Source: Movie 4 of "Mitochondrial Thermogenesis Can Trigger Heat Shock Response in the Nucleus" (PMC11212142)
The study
The authors ask whether heat made inside cells by mitochondria can affect heat shock factor 1 (HSF1), a protein that responds to heat stress. They treat cultured human cells with FCCP, a protonophore that carries protons into the mitochondrial matrix and uncouples respiration from ATP synthesis, and follow HSF1.

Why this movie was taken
It is the wide view of a live recording made to test FCCP in another cell line. The legend says MCF10A cells stably expressing HSF1-EGFP (the main text lists the cell lines in a different order, so U2OS is possible). Green is HSF1-EGFP and shows where HSF1 is; there is no other marker. Single panel. The legend of the matching close-up movie gives normal growth medium for 0-30 min, then medium with FCCP for 30-82 min, with no washout. The printed zero-based clock runs from 0 to about 1 h 21 min over 160 frames, on average about 30 s apart. Scale bar 50 µm.

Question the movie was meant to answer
Does the distribution of HSF1-EGFP in these cells change after FCCP is added, and if so, when and how?

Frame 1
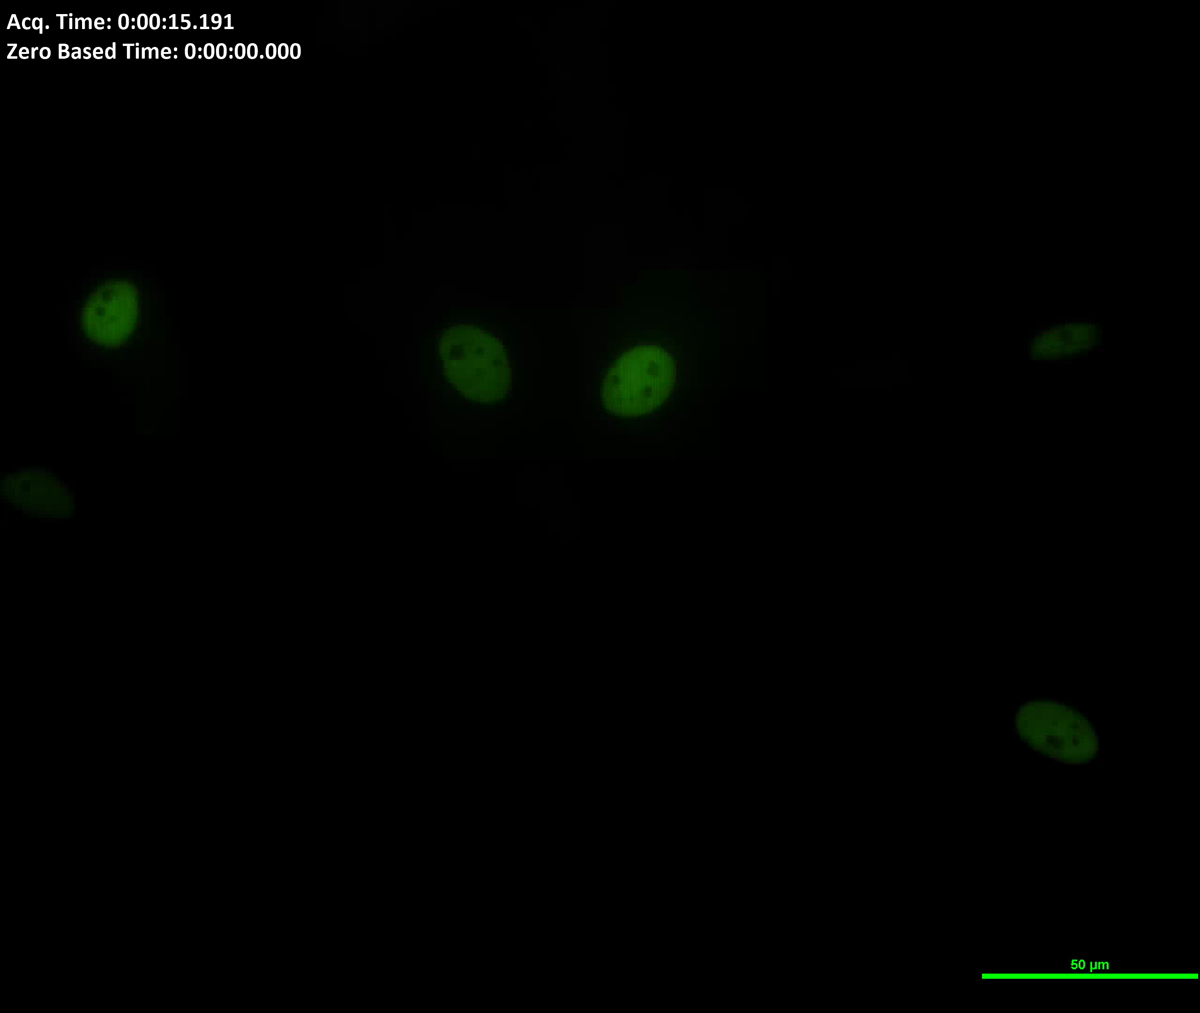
These cells are in their resting state: HSF1-EGFP sits almost entirely in the nucleus and is spread evenly through the nucleoplasm, with no bright foci in any of the six nuclei. The dark round holes in most of them are very likely nucleoli, which exclude the protein, while the cytoplasm is too dim to outline the cells. The nuclei differ several-fold in brightness, probably because each cell carries a different amount of the stably expressed fusion, so each is best compared with itself over time.

From other work, HSF1 in unstressed cells is mostly an inactive monomer restrained by chaperones such as HSP70 and HSP90. Heat or misfolded protein releases it to trimerize and bind heat shock elements, and in human cells much of it also gathers on satellite III repeats as nuclear stress bodies. Such foci would be a visible sign of activation here, although their absence does not prove that HSF1 is wholly inactive.

FCCP will let protons bypass ATP synthase, so the energy of respiration is released as heat. It can also lower ATP and acidify the cytosol, so a change in HSF1 would not by itself identify heat as the trigger. By the companion legend, the cells are now in normal medium, giving a baseline of about 30 minutes.

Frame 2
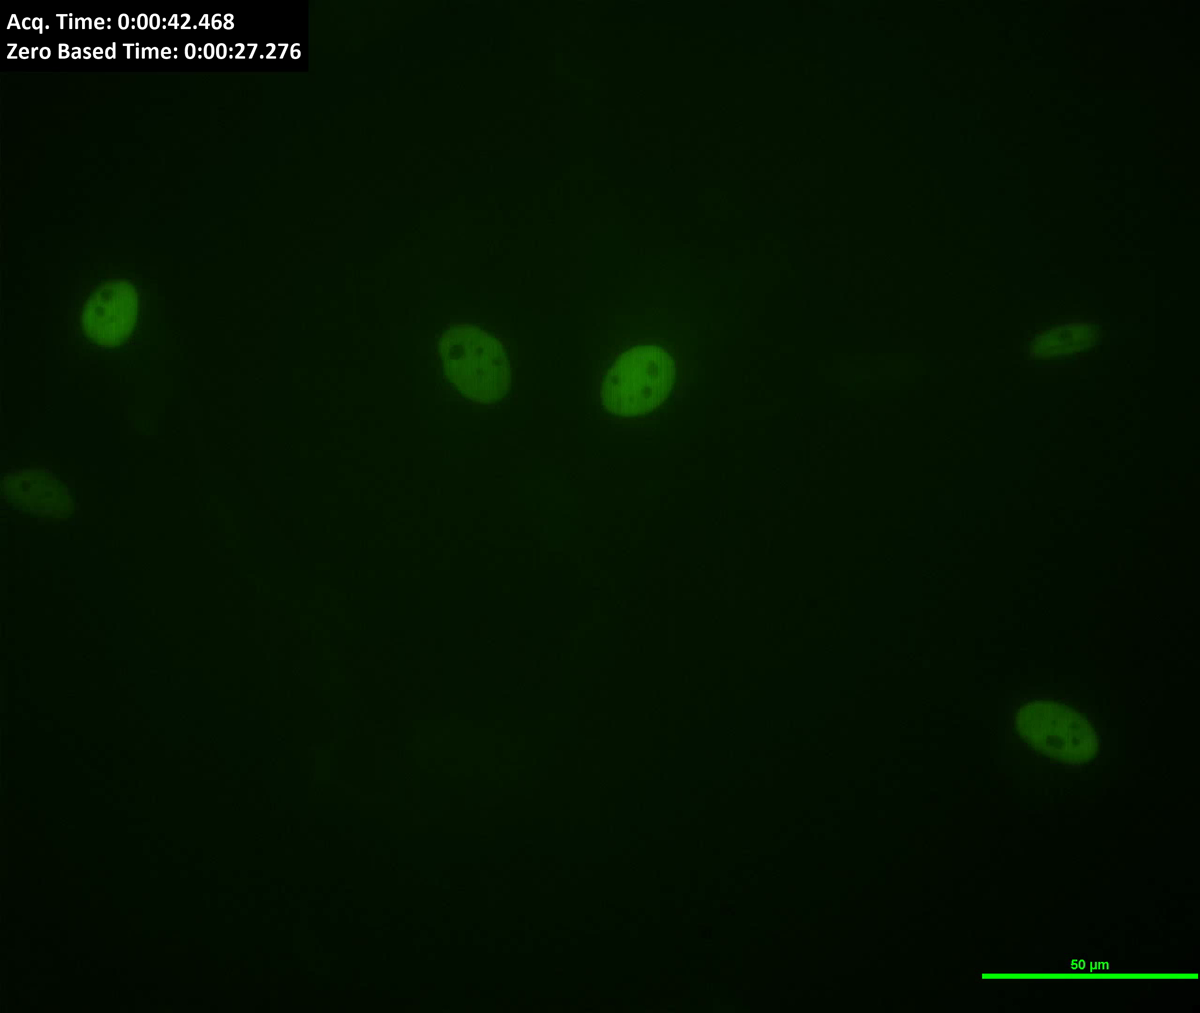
HSF1 has not redistributed over these 27 seconds. In all six nuclei HSF1-EGFP still fills the nucleoplasm evenly, without foci, and the nucleolar holes in the two central nuclei keep their number and positions. The cells are in normal medium, so this is what resting HSF1 should do.

The whole field is slightly brighter, including the space between cells, which points to a change in illumination or display scaling rather than new HSF1. Cells could not make and fold that much fusion protein in half a minute, and export from the nucleus would dim the nuclei, which has not happened. Very faint patches now show away from the nuclei; they may be cytoplasm with weak autofluorescence or a little HSF1-EGFP, but they are too dim to assign. For later frames, a change in pattern within a nucleus will therefore be better evidence of an HSF1 response than a change in overall brightness.

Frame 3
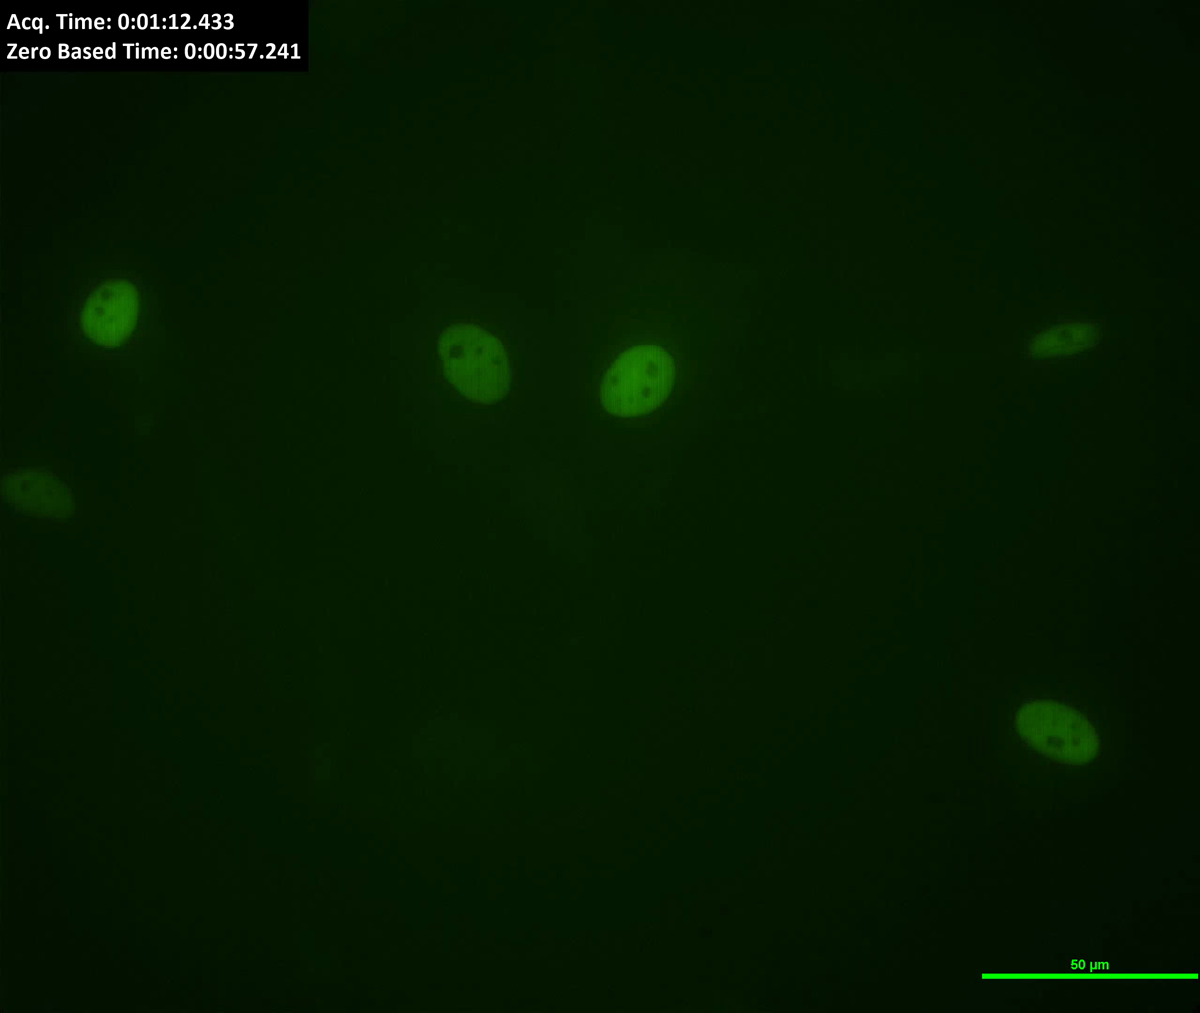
HSF1 remains in its resting distribution a minute into the baseline: HSF1-EGFP is still spread evenly through all six nucleoplasms, without foci. The larger nucleolar holes persist in the same places. Some of the smallest holes are harder to make out, but the nuclear outlines have not changed, so slight defocus or compression is likelier than HSF1 entering nucleoli.

The signal between cells has risen again, this time out to the edges of the field, while the nuclei have hardly brightened. A rise that includes cell-free areas supports the earlier reading of a background or display change rather than HSF1 leaving the nucleus. The faint patches outside the nuclei have mostly become less distinct against it, so they still cannot be assigned to cytoplasmic HSF1. Three similar frames also suggest that the first exposures to excitation light have not caused visible HSF1 clustering, although a slower light stress remains possible.

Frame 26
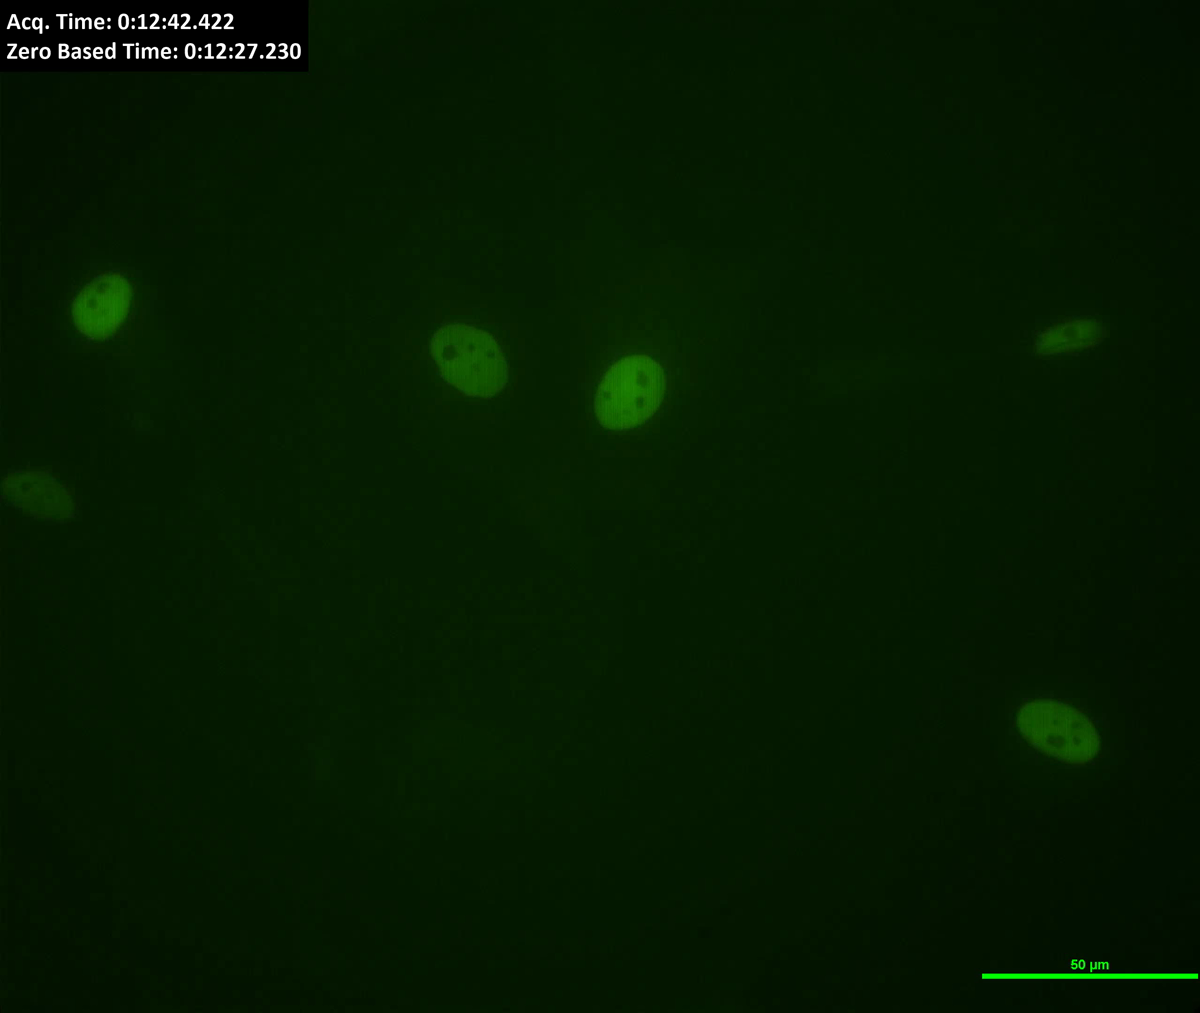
HSF1 stays in its resting distribution through more than 12 minutes of baseline: HSF1-EGFP remains evenly spread in the nucleoplasm, without clear foci, and the larger nucleolar holes can be followed throughout. About two dozen exposures have therefore not driven visible clustering, which makes light stress a weaker explanation for any later foci, and the nuclei have kept nearly all of their brightness.

What has changed is nuclear position. The brighter central nucleus has drifted steadily by about 3.3 µm and the upper one of the left-hand pair by about 2.6 µm, in different directions, while the lowest nucleus has barely moved, so the cells themselves are moving rather than the stage. Both central nuclei have also turned slightly, carrying their nucleoli with them. Probably the cytoskeleton is pulling on the nuclei as the attached cells crawl or change shape, though the cell edges cannot be seen. Such movement is ordinary in living adherent cells and shows no sign of an HSF1 response.

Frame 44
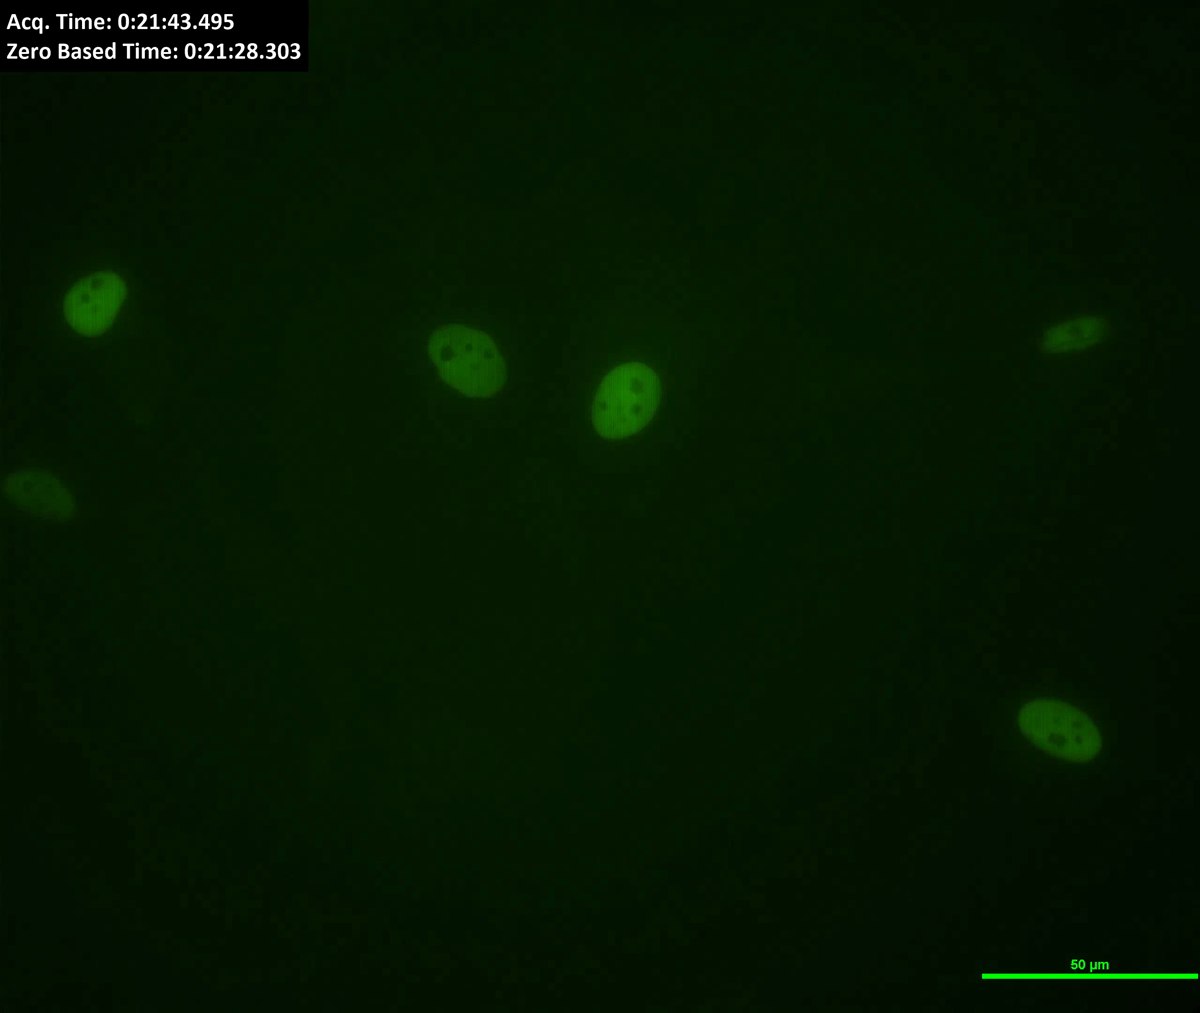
HSF1 is still in its resting distribution at about 21.5 minutes, with roughly eight minutes of normal medium left if the companion legend's timing applies. HSF1-EGFP fills each nucleoplasm evenly around the same large nucleolar holes, and no nucleus has gained foci or lost signal to its surroundings. The baseline is therefore steady, with no gradual clustering that a later FCCP response could be mistaken for.

The cells keep moving their nuclei at an ordinary slow pace. The brighter central nucleus and the upper left-hand one have each gone about another 2 µm on their earlier courses, and the narrow right-hand nucleus about 1.5 µm outward, while the lowest has stayed nearly still. The upper left-hand nucleus has also become slightly flattened on one side, probably as cytoskeletal forces change around it.

All nuclei are slightly dimmer, but so is the background, so modest bleaching or a display change is likelier than HSF1 loss.

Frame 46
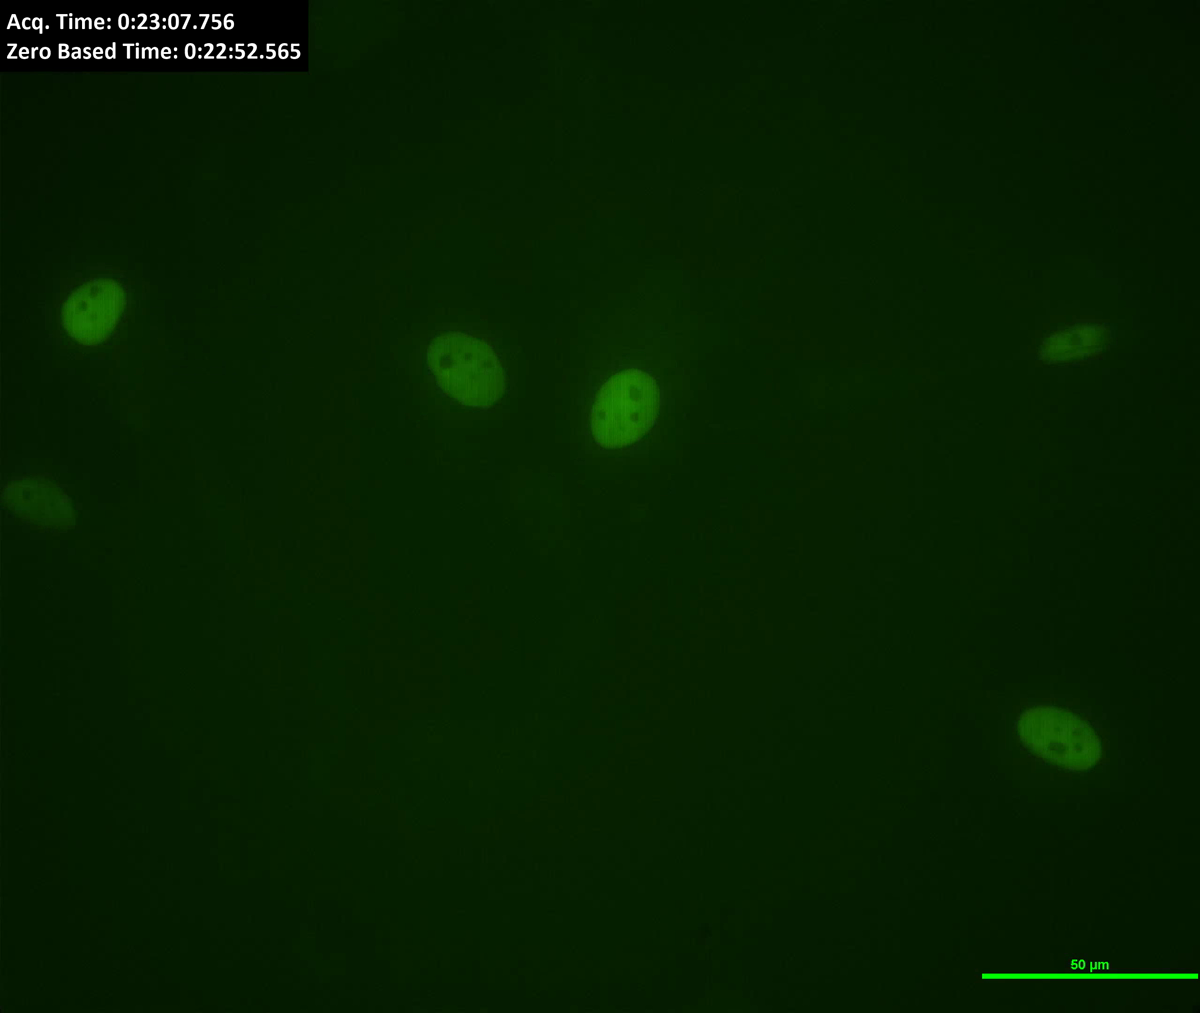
HSF1 has not responded over these 84 seconds: HSF1-EGFP still fills all six nucleoplasms evenly around the same main nucleolar holes, with no foci and no clear loss to the cytoplasm.

The cells were probably disturbed from outside, most likely by the change to FCCP medium. All six nuclei shifted together by about 1.9 µm, keeping their spacing and orientation, so the dish or stage moved and the cells did not crawl. The shift came after 22:12, within a 55-second gap in place of the usual 30 or so, and the background rose across the field, including cell-free areas, as a fluorescent or fresh medium would make it do. The companion close-up shows the same combination on its own clock, a long gap between 22:02 and 23:27, a jump of the nucleus and a near doubling of the background, although its legend gives 30 minutes. Refocusing or a stage correction could still explain the shift and pause, and nothing marks the drug directly. If FCCP is now present, HSF1 shows no immediate clustering.

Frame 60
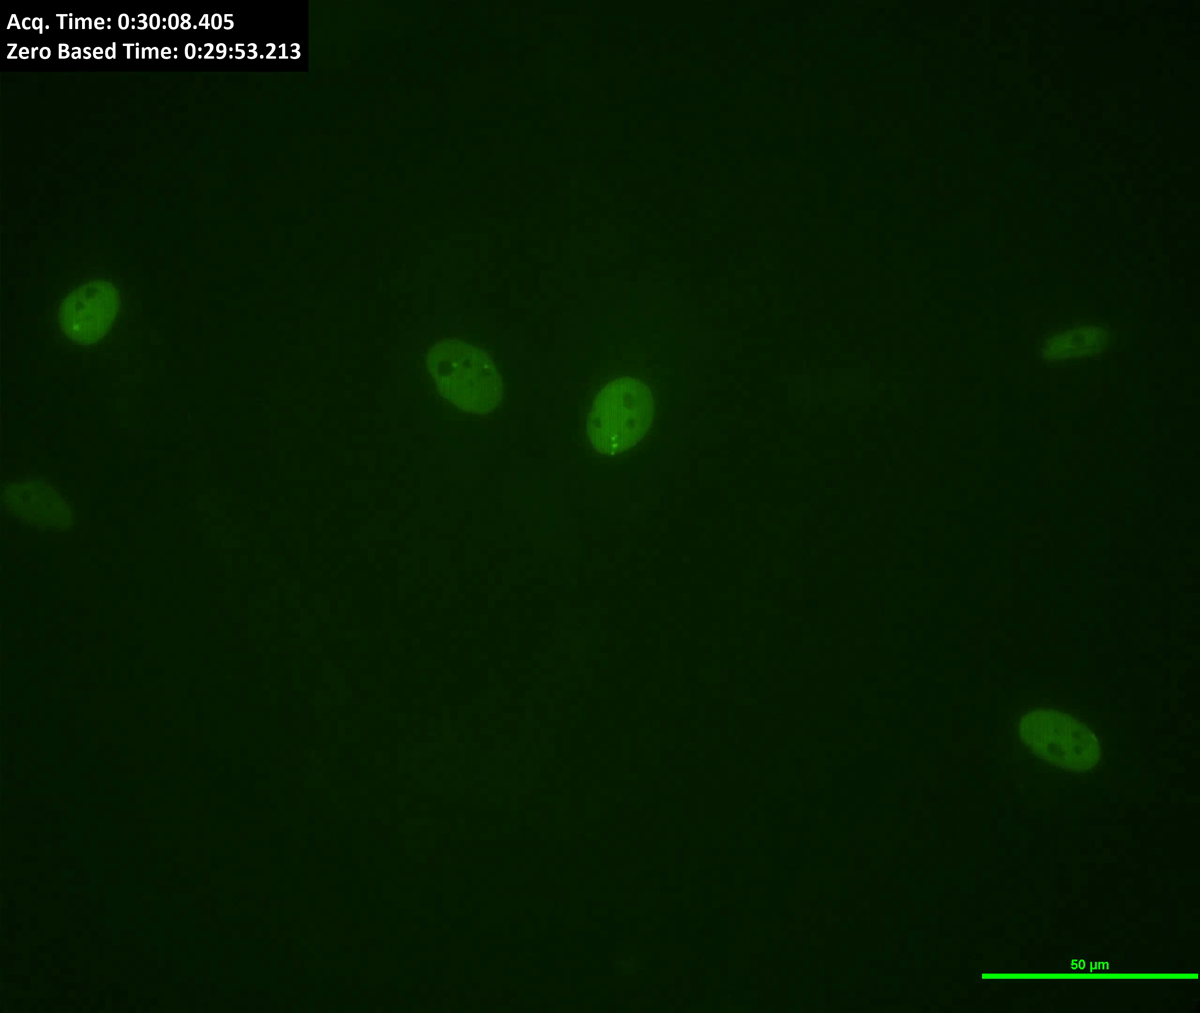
HSF1 has begun to gather into nuclear foci, the first change in its distribution. HSF1-EGFP is still even at about 26:30, gives at most a hint of spots at 27:40, and by 28:38 forms distinct points in the brighter central nucleus that keep brightening to 30:08. That nucleus has a cluster of about three at one end, its neighbour two beside nucleoli, and the upper left-hand nucleus one. The lowest may have a small one at its rim; the two dimmest show none clearly, though weak foci could be missed there.

Probably HSF1 is trimerizing and binding satellite III repeats, building nuclear stress bodies. Few, fixed sites that brighten in place fit this, but no DNA marker confirms it. Most HSF1 remains diffuse, so the foci probably draw on the existing nuclear pool.

Onset before 30 minutes supports FCCP addition near the 22-23 minute jolt, a lag of roughly five to six minutes. The foci cannot tell heat from ATP loss or acidification.

